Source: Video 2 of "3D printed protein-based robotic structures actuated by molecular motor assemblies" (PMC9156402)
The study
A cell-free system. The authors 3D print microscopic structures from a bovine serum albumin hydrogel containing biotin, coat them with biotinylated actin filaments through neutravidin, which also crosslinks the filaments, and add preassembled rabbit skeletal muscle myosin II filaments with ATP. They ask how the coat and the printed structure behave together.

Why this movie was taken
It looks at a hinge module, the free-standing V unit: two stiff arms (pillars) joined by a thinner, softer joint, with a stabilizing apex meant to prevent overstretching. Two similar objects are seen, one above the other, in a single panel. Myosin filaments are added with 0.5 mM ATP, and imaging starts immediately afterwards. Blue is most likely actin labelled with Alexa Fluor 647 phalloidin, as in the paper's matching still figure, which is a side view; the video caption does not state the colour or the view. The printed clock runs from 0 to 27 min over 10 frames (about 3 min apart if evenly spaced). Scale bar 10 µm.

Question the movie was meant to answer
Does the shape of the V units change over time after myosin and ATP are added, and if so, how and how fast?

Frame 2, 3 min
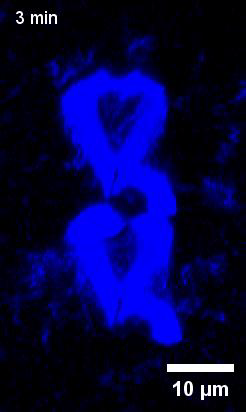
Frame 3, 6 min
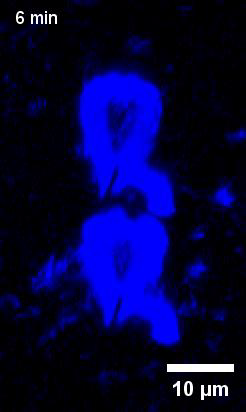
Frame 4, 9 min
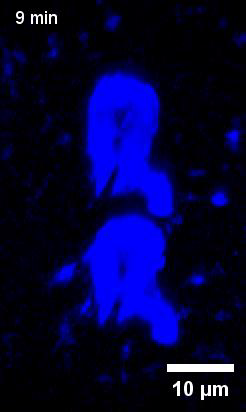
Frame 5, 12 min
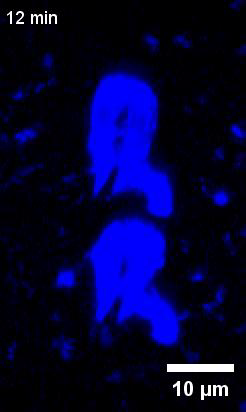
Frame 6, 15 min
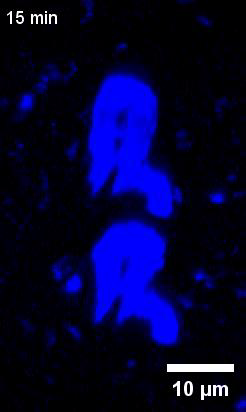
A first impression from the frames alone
The apex splits into two feet that spread as the arms close, giving a second readout of joint rotation. Seen: thin slits appear at 3 min in both units and become wedges as the arms close, while the left foot kicks outward. The wedge seems to open slightly further after the gap between the arms has nearly closed. Inference: the feet are two halves of a stop that touch when the V is open and part when it folds, so the arm acts as a lever pivoting about the joint. The wedge is less obscured by thickening actin than the inner gap, so it supports true bending and may show slow late creep.

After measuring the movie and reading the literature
A designed slit opens as the hinge folds
The pointed base of each printed V parts into two feet as the arms close because the designers put a half-micrometre slit there, and the paper's own drawings, simulations and stills already show it opening as the free arm pivots.

What cannot be tested comes first. This movie labels actin only, and neither a gel channel nor a V unit without its apex exists among the files. The control that could be run went against the late part of the claim.

Each V unit is a hinge: two stiff hydrogel arms, one held by a post, meet at a thin joint above a pointed apex. The first reader saw the apex divide into two feet that spread as the arms close, and inferred a split stop and a lever.

The division is seen in 2 of 2 units. A faint line at 3 min becomes a wedge, and the gap grows from about 0.65 µm at 6 min to 2.35 and 2.81 µm at 27 min. The left foot turns outward, while the right foot and the inner edge and bottom of the post stay nearly still. Wedge angle follows the outline of the free arm with a slope near one, as a bar pivoting about a joint should. The display is saturated, which hides the slit at 0 min; the paper's still of a very similar unit shows it already there.

Among other movies, 1 of 3 opened repeats it: the gel-coloured zigzag of Video 4. Video 3, with round joints, shows no split but is coarse, and Video 7 is undecided.

The source paper settles the cause of the main opening. Its drawings give a 0.5 µm slit, SEM shows it in bare gel, Fig. 3a and the gel-coloured stills show the feet spread, and the finite-element hinge makes the same outward kick. A torn coat over an intact apex is therefore very unlikely. The stop function is the authors' stated purpose and is not tested by a closing hinge.

The reader also proposed slow late creep and a readout less obscured by actin. From 15 to 27 min the gap grows by 0.3 to 0.5 µm in both units and the left foot's centre moves by 0.24 to 0.41 µm. But the outer outline of the post moves by 0.42 to 0.60 µm in the same interval while its inner edge stays put. Actin outlines can therefore shift this much on a structure that does not move. In most tests the foot also thins, and body width hardly changes. I leave creep as possible, not shown, and the 'cleaner readout' claim as unproven.

The only paper opened is the source itself; searches gave no separate report of this hinge. The main finding is real, correctly explained and part of the published design, so it scores low.

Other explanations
1. Torn coat over an intact apex: 1%. Against: slit in bare SEM, gel-coloured images and design. 2. Saturation or changing coat thickness around a fixed slit: explains why the slit is hidden at 0 min and adds error, but not a 17-32 degree turn of one edge nor two feet in the gel channel; 2% for the main opening, about 50% for the late part, because the fixed post's outline shifts by a similar amount. 3. Drift or tilt of the whole unit: 1%; post inner edge and bottom are stationary from 9 min. 4. Joint fracture: under 2%; both bodies stay connected, though microscopic damage cannot be excluded.

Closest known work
PMC9156402 (source, opened by passages and figures): same hinge, slit, pivot and finite-element model; it plots tip velocity rather than foot gap. It is the only paper I opened. PMC8231144 and PMC7730897 (not opened, abstracts only): piezo-driven flexure-hinge levers, a lead showing that hinge levers are ordinary engineering. No search hit described this printed actomyosin hinge elsewhere. Left as new: only the use of the foot gap as a number, and a doubtful late opening.

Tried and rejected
Thresholds 110 to 220 compared. Wedge angles at 3-6 min are unreliable because the slit is narrower than the blur (some are negative). Lower-unit angle at 24 min, threshold 200, is a fit outlier (43.5 degrees). Inner dark area rejected as a comparison: saturated. Phase-correlation post registration was too insensitive (it missed the outer-edge shift), and before 9 min the upper box includes the neighbouring unit; replaced by edge tracking. My first view that late opening was probably creep was withdrawn after the post control. Right-arm outline crossings were too erratic to use.

